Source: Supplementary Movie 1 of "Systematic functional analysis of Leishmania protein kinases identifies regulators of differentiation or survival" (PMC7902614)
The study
The authors use CRISPR-Cas9 to delete protein kinase genes one by one in the parasite Leishmania mexicana, then test the mutants for growth, motility and progress through the life cycle.

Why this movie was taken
Four deletion mutants were followed up individually after a pooled transwell motility screen. Live promastigotes (the insect-stage form, which carries a flagellum) are filmed by phase contrast with a 60x objective; there is no fluorescent marker. Five panels, same scale: top row T7Cas9 (parental line), Δulk1, Δmpkk2; bottom row Δ29.0600, Δ02.0570. The text calls two of the four mutants Δulk4 and Δstk36; the panels labelled Δulk1 and Δmpkk2 are probably these, but the paper does not say so. Acquired at 500 frames per second and played at 1/5 of true speed; no clock is printed and the total duration is not stated. Many file frames appear to be duplicates. Scale bar 20 µm.

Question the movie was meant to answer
How do the cell shape, flagellum and movement of each mutant compare with those of the parental line?

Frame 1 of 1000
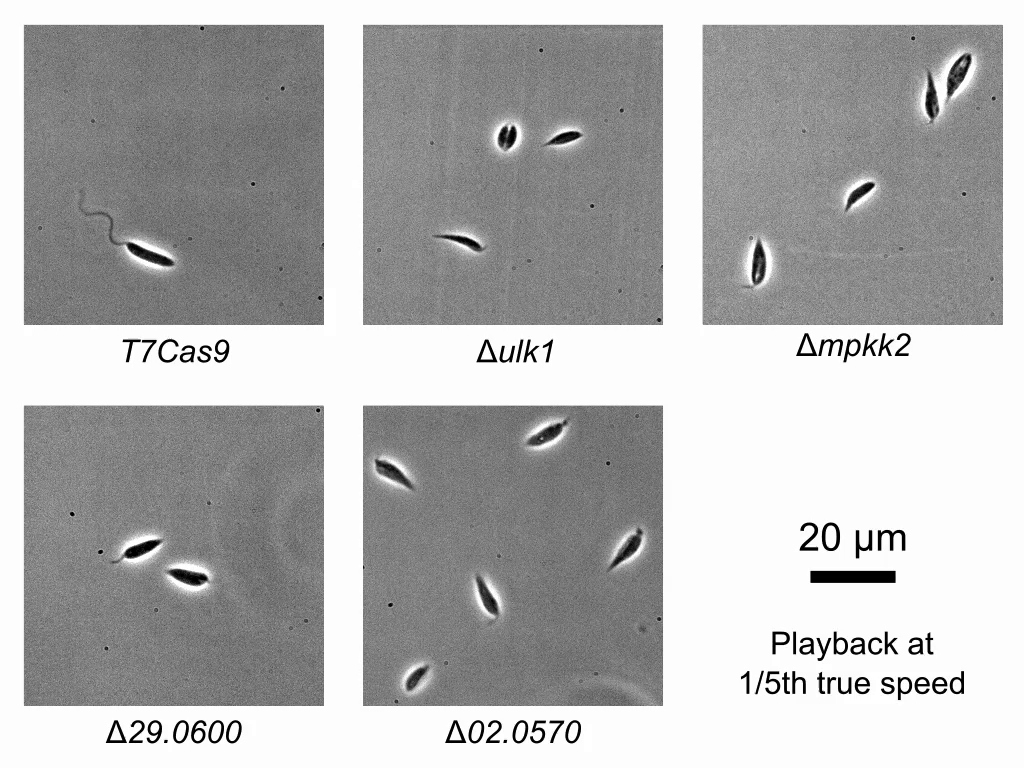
Leishmania promastigotes swim with a single flagellum that leaves the flagellar pocket at the anterior end of the cell. From other work, dynein motors slide the doublets of its 9+2 axoneme, with a paraflagellar rod alongside; waves running from tip to base pull the cell forward flagellum-first, while base-to-tip beats reorient it. Intraflagellar transport builds and maintains the organelle, and kinases can act on its assembly, length or beat. The experiment asks which of these fails when each kinase gene is lost.

The parental T7Cas9 cell has a slender body about 13 µm long and a flagellum of roughly 20 µm bent into opposing curves, as expected of a beating axoneme, though one frame cannot show wave direction or swimming. None of the mutants shows a comparable flagellum. Their bodies are mostly shorter and spindle- or teardrop-shaped, with only short projections on some cells, clearest on one Δ29.0600 cell and as small anterior nubs on some Δ02.0570 cells. Some tapered ends may be posterior tips rather than flagella. The two-lobed Δulk1 cell is probably dividing or incompletely separated. The defect therefore looks like one of building or maintaining the flagellum, rather than only of beating, although a thin or out-of-focus flagellum could be missed.

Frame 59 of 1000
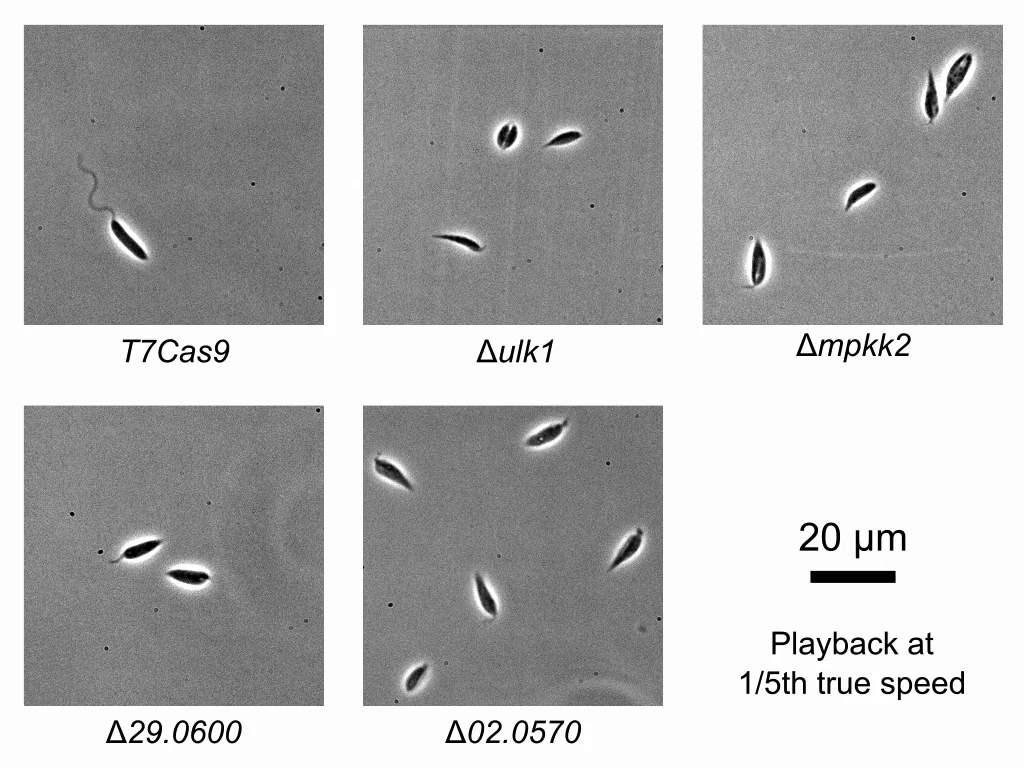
The parental axoneme is sending bends from its tip to its base and so pulling the body forward. In T7Cas9 each bend can be followed over successive frames as it runs down to the cell body, about six beats in this interval (one per roughly nine file frames), while the cell advances about 6 µm flagellum-first. This is the symmetric swimming beat known from other work in Leishmania (PMC7595685). The body rocks by about 15° with each beat, as it must when sideways forces from the flagellum alternate. Averaged over beats it also turns by nearly 20° to one side, so the path bends as the cell advances.

The mutants stay essentially in place. At this scale water's viscosity stops a cell almost as soon as thrust ends, so their stillness means little or no propulsion. The short projection on one Δ29.0600 cell keeps much the same curve. Its neighbour has a fainter short flagellum that moves out to one side and then sweeps back through about 75° in some 12 frames, while the body tilts the opposite way. Brownian rocking would not produce so fast a counter-movement, so dynein in this stub is probably active although it moves the cell nowhere.

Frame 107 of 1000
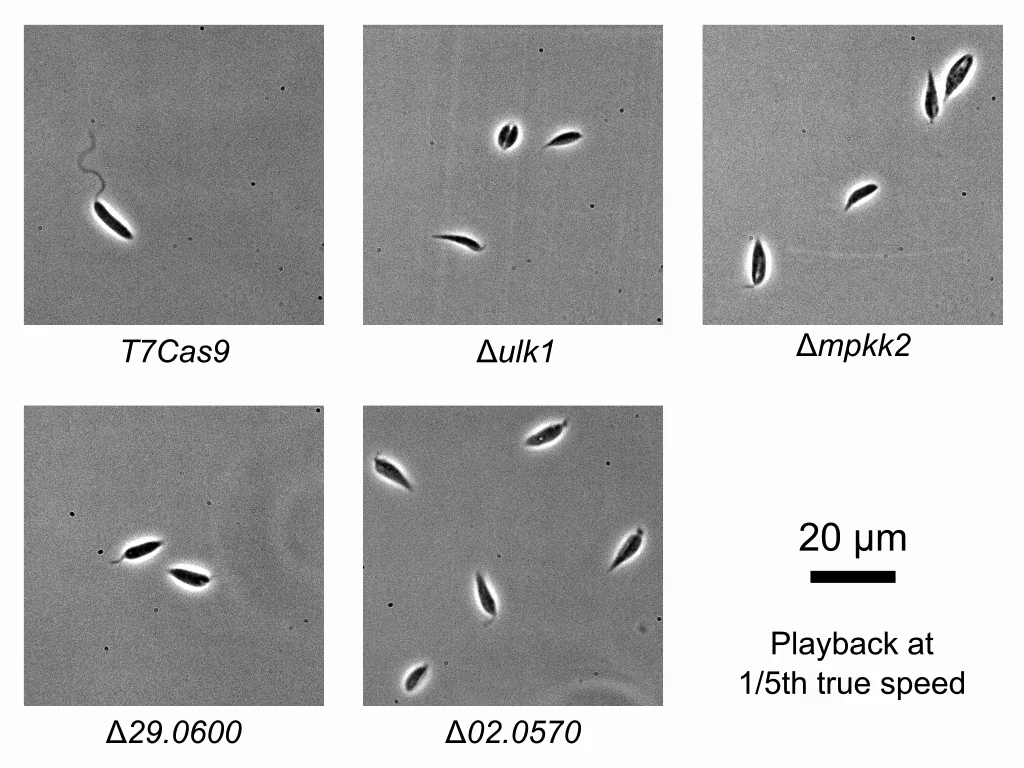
The parental axoneme keeps driving tip-to-base bends, five to six beats in this interval, and T7Cas9 gains about another 6 µm flagellum-first. The body rocks through about 15° in each beat. With no outside force to push against, a swimming cell's body must counter-rotate as sideways forces from the flagellum alternate, so this rocking is a by-product of the beat. Beneath it the heading still turns, by roughly 10° to the same side, and the flagellum's average line lies about 20° to that side of the body axis.

The mutants again make no headway, but the second Δ29.0600 flagellum is beating. It swings through about 75°, back and forth, at roughly 25 file frames per cycle against about nine for the parental beat, and its body tilts in the opposite sense each time. Such repeated, counter-balanced strokes fit active bending and are hard to explain by focus or Brownian rocking. The stub is probably too short to carry a full propulsive wave. Its neighbour's projection holds its curve. Short stubs on two Δmpkk2 cells do not visibly move; they suggest shortened rather than completely absent flagella in those cells.

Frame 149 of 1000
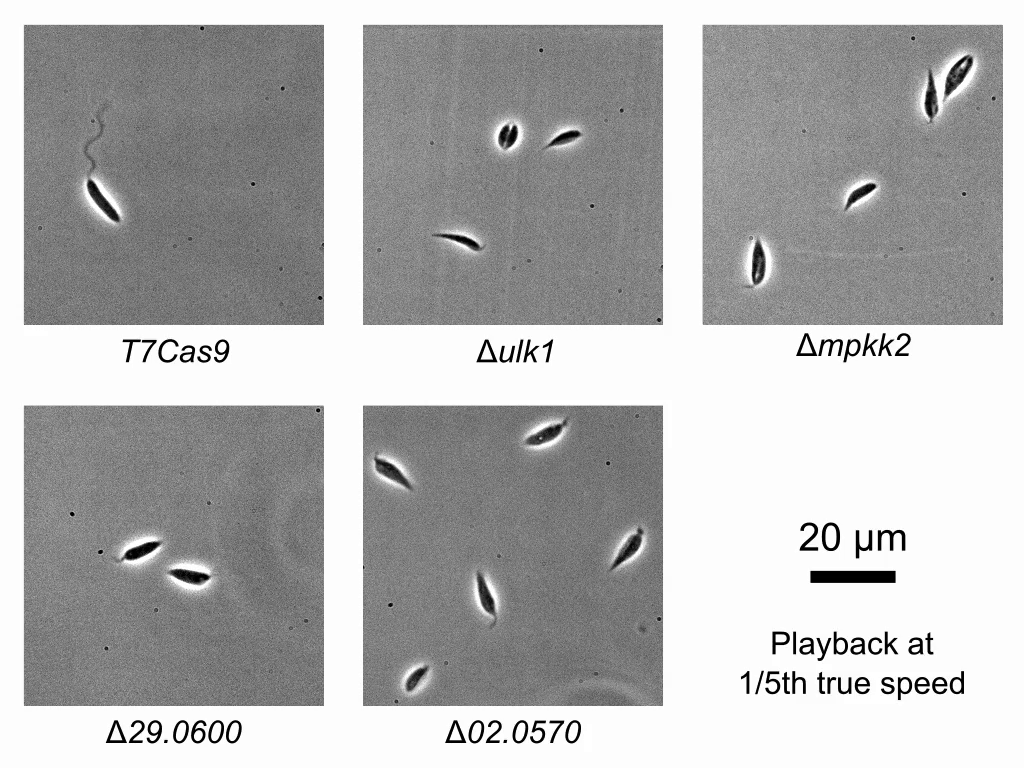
The parental axoneme keeps producing forward thrust while the body rocks around a curving path. T7Cas9 gains about 5 µm in five tip-to-base beats. Each beat rocks the body by about 18°, but the swings do not cancel: averaged over beats, the body turns by about 14° to the same side as before. The flagellum's average line stays about 25° to that side. A beat whose two half-strokes are unequal would leave this kind of residual turn.

Some mutant stubs also move. The second Δ29.0600 flagellum makes shallower swings than before, and the first cell's stub starts to shorten from view and lose its curve near the end of the interval. The projection on the central Δ02.0570 cell swings over by about 30°, but slowly, across some four parental beat periods. Weak bending could do this, and so could passive flexing or slight rolling of the cell. The bodies still make no headway, probably because such short stubs cannot hold a full propulsive wave. Δulk1 and Δmpkk2 cells show no clear change.

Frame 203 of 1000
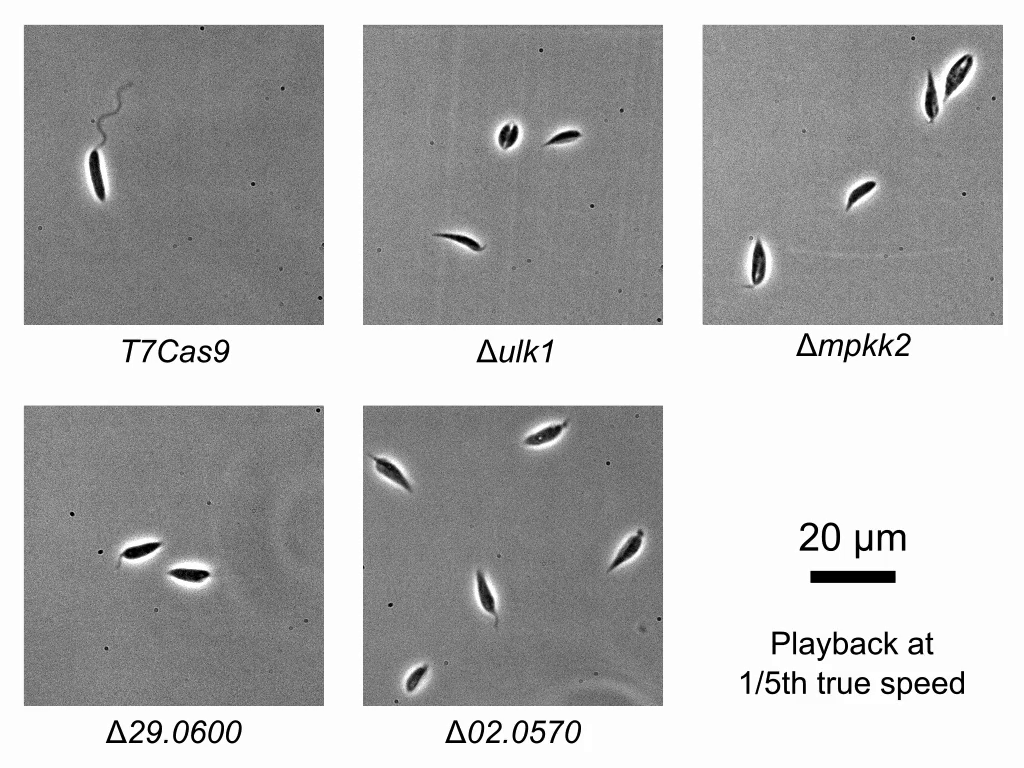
The parental axoneme still pulls T7Cas9 forward, about 6 µm in six to seven tip-to-base beats, and the cell keeps turning. Averaged over beats, the body rotates by about 16° to the same side and fairly evenly, with rocking of about 18° per beat on top. The flagellum's average line turns with it and stays roughly 27° to that side of the body axis, so the cell turns as a whole. A lasting asymmetry in the beat would produce such a steady turn.

The first Δ29.0600 flagellum now starts to beat. It bends slowly right across to the other side of the body axis and back, then begins quick swings of about 50°, and the body tilts the opposite way with each. Axonemes are too stiff for thermal motion to do this over so short a length, so its dyneins are almost certainly active. The second Δ29.0600 flagellum instead stops swinging and lies faintly near the body's line, so activity comes in bouts. A projection on one Δ02.0570 cell straightens slowly. No mutant gains ground, and Δulk1 and Δmpkk2 cells remain essentially still.

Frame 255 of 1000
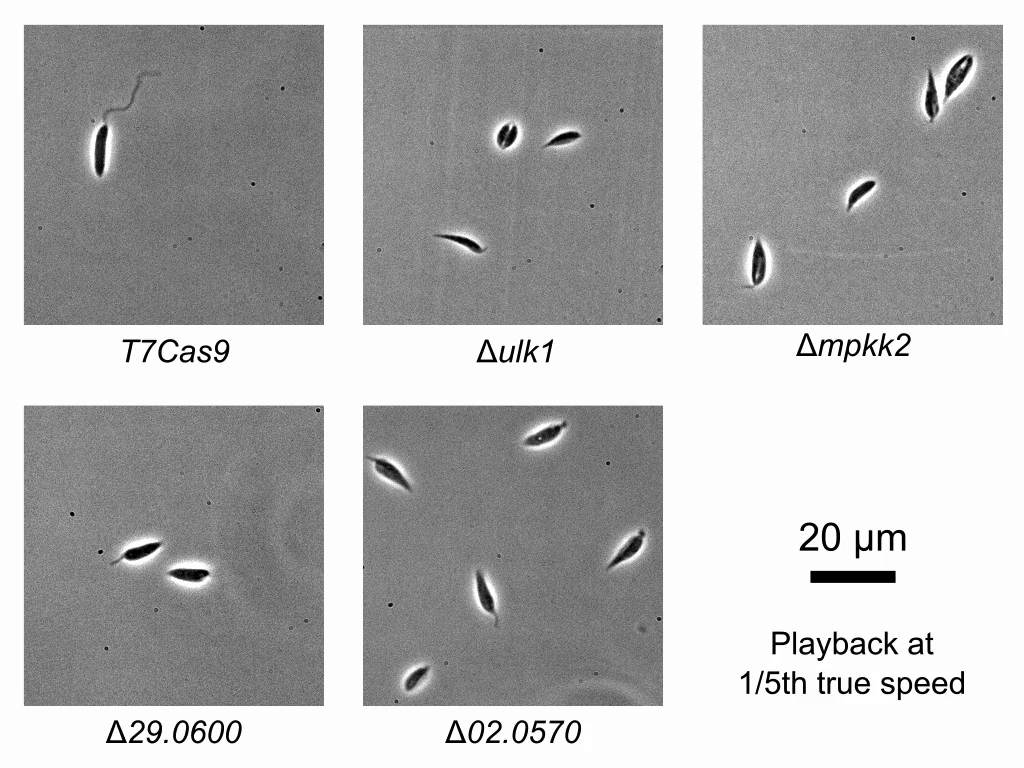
The parental axoneme keeps pulling T7Cas9 flagellum-first for about another 6 µm, and its beat carries a lasting bias to one side. Tip-to-base bends continue, about six of them, and the body rocks by roughly 13° with each. Averaged over beats it turns by about 18°, evenly through the interval. Throughout, the flagellum's average line stays angled about 27° to the turning side of the body axis, and its outer part curves furthest that way. A beat with a static bend superimposed on its travelling waves would do this, because its sideways forces would not fully cancel between strokes; in other flagellated cells such a bend makes the path curve.

The first Δ29.0600 flagellum makes two more full swings of about 50°, one per 16–17 file frames or about half the parental rate, then stops and settles near the body's line. Its body rocks in opposition during the swings and goes quiet when they end, so bending of the flagellum drives the rocking. It moves the cell nowhere. The second cell's flagellum stays quiet. The Δ02.0570 stubs hold roughly their shape, and Δulk1 and Δmpkk2 cells show no propulsion.

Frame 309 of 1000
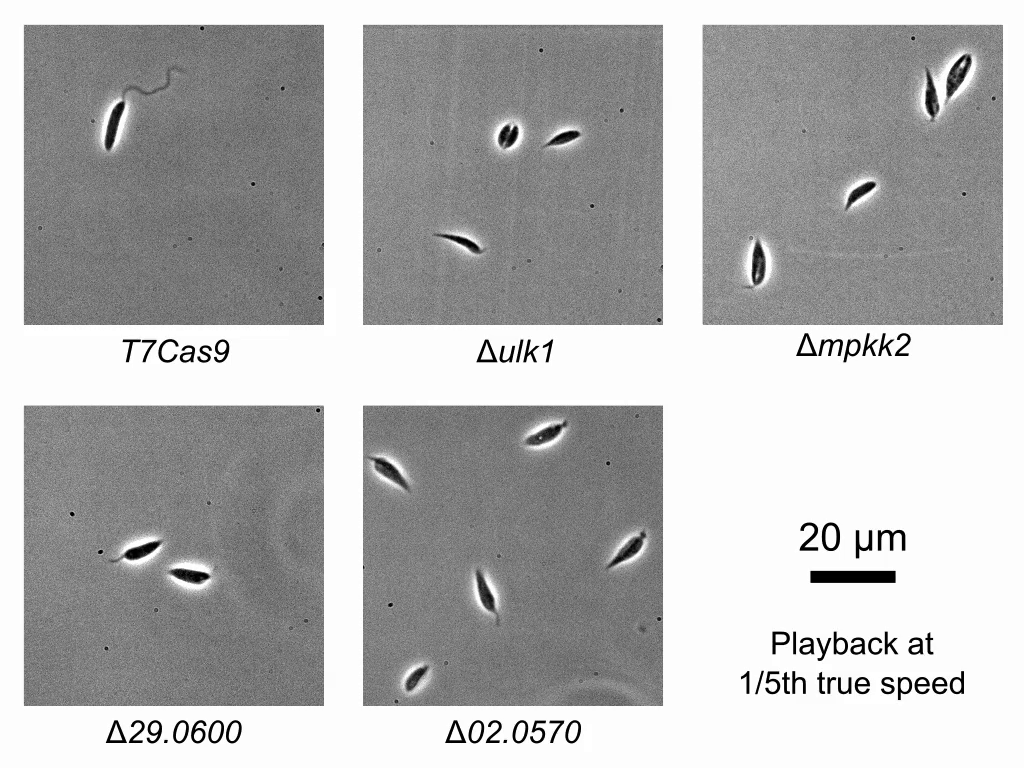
The parental axoneme keeps pulling T7Cas9 flagellum-first, about 6–7 µm this time, and its beat stays biased to one side. Bends run from tip to base in every beat, as expected for forward swimming. The body rocks by about 14° per beat and, averaged over beats, turns a further 16° or so toward the side where the flagellum's mean line stays, 25–30° off the body axis. Single views differ more, up to about 50°, because the flagellum is caught at different points of its stroke. The cell travels along a line between the two axes and nearer the body's, so thrust probably acts obliquely and steers the anterior end that way.

The first Δ29.0600 flagellum is now quiet, with a curve near its tip. Its neighbour's flagellum resumes: from lying near the body's line it swings one way and then through about 85° to the other, and the body tilts in response. Both cells can therefore bend their short flagella, in separate bouts, but neither gains ground. Δ02.0570 stubs change little. Δulk1 and Δmpkk2 cells make no headway.

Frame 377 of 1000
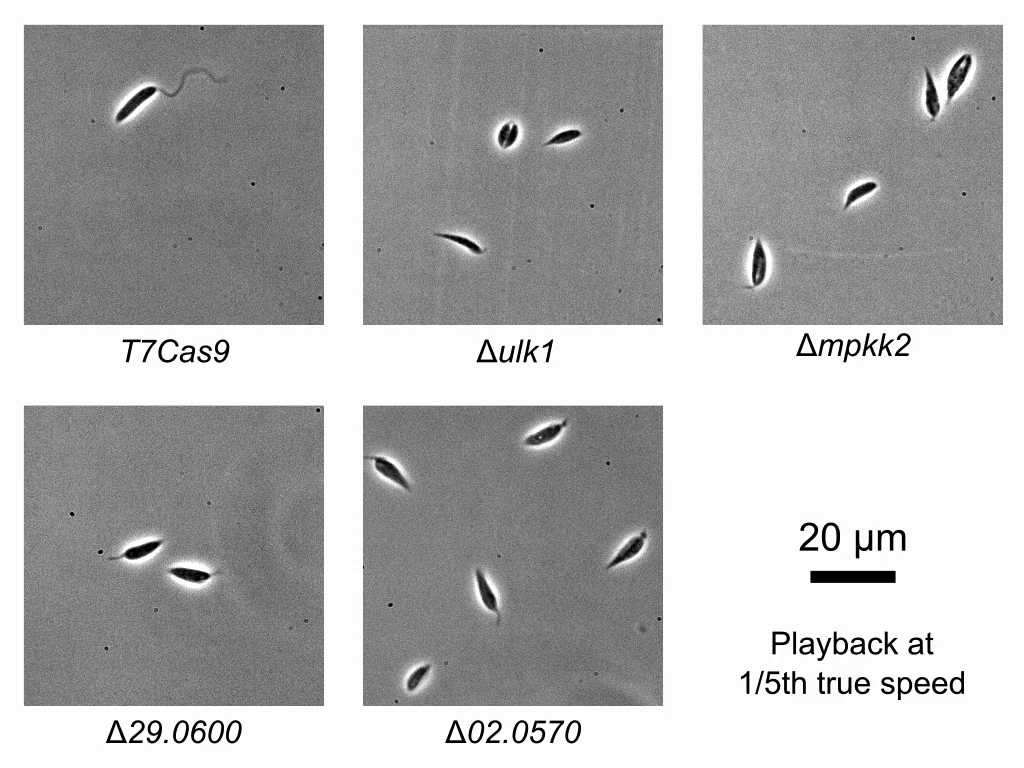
The parental axoneme keeps turning the cell while pulling it flagellum-first. T7Cas9 advances about 7 µm in eight tip-to-base beats, and averaged over beats its body rotates by about 23°, again toward the side where the flagellum lies. The turn is spread fairly evenly over the interval, roughly 3° per beat, beneath rocking of about 13°. The flagellum's mean line rotates with the body and keeps an average angle of about 27° to it. The cell is therefore turning as one oblique unit, not swinging its body into line with the flagellum. Turns in one direction in every interval so far strengthen the case for a biased beat, though slight curvature of the body could contribute.

The second Δ29.0600 flagellum beats repeatedly, with strokes of about 30–50° at roughly 17 file frames each, about half the parental rate. It is now clear enough to call a short, motile flagellum. Its neighbour's stub straightens and stays quiet. Neither cell gains ground. Stubs on Δ02.0570 cells barely change, and Δulk1 and Δmpkk2 cells remain without propulsion.

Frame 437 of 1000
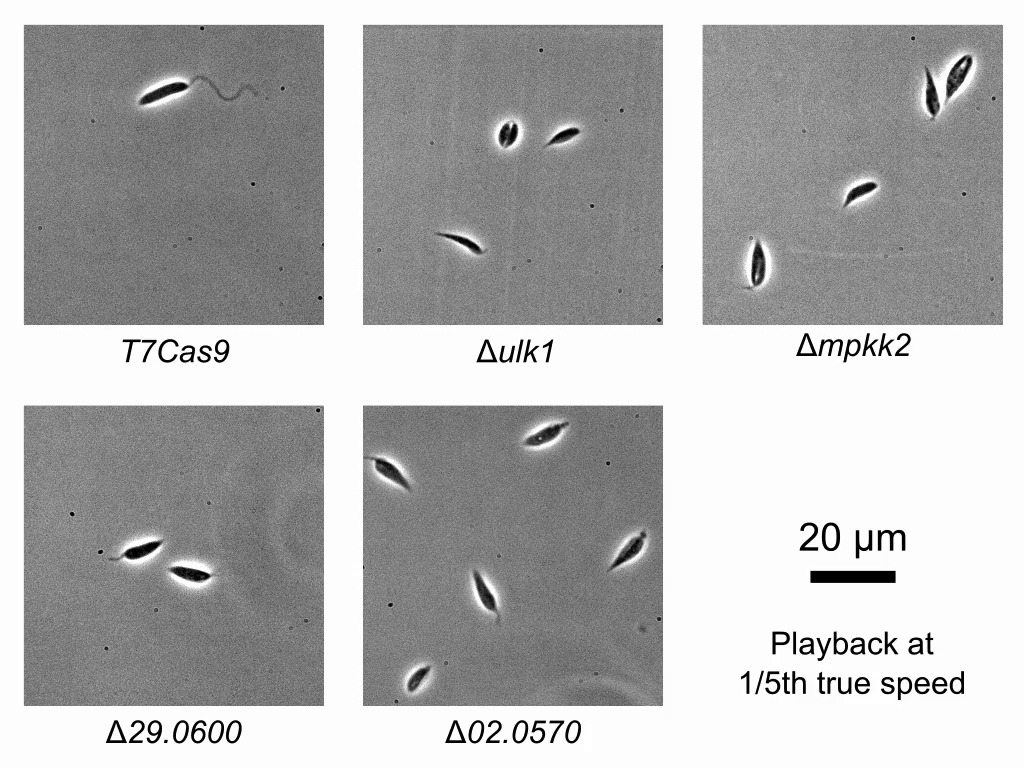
The parental axoneme keeps pulling T7Cas9 flagellum-first, about 7 µm this time, and continues to steer it toward the same side. The body rotates by about 20° on average over seven to eight beats, and rocks by about 13° in each as flagellar bends arrive at its base. Beat-linked rocking therefore rides on top of a slower turn. The flagellum's mean line rotates by a similar amount, staying near 27° from the body axis, and the cell again travels between the two directions. A maintained asymmetry in the beat explains this steady turn, although other causes, such as a nearby glass surface, cannot be excluded.

The second Δ29.0600 flagellum makes another stroke of about 50° early in the interval, then mostly holds out to one side with only small movements. Its activity is therefore intermittent rather than a sustained beat. The first cell's stub changes shape only slightly. Neither cell advances. Δ02.0570, Δulk1 and Δmpkk2 cells still show no clear propulsion.

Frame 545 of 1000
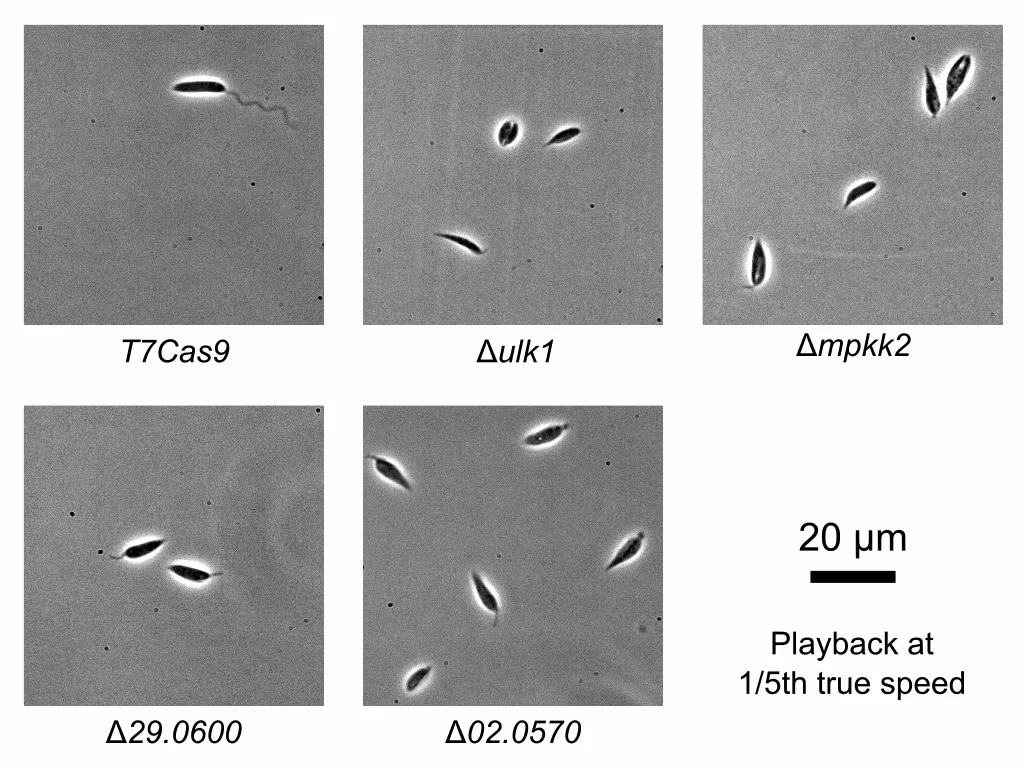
The parental axoneme briefly falters and recovers while still pulling T7Cas9 flagellum-first, about 9 µm over this longer interval. Near frame 450 the tip seems to miss a wave, and one unusually long, deep bend runs down the flagellum. As it reaches the base, the body swings nearly 40° away from the usual turning side, then back. The next bends, at about frames 460–480, are shallow and tightly spaced, and the cell slows to under half its usual advance before full-size bends and speed return. Shallower bends push less fluid, so thrust probably fell with them. Waves still run tip to base, so this is a disturbed stroke and not the base-to-tip beat that reorients the cell. Over the whole interval the heading still turns by about 20° to the same side, and the flagellum's mean line keeps its 25–30° angle to the body.

The second Δ29.0600 flagellum lies faintly near the body's line, then swings out through about 60° and is distinctly visible at the end. The central Δ02.0570 projection redirects by about 35°, slowly. The mutant cells make no headway, and the Δulk1 and Δmpkk2 cells show no clear beating.

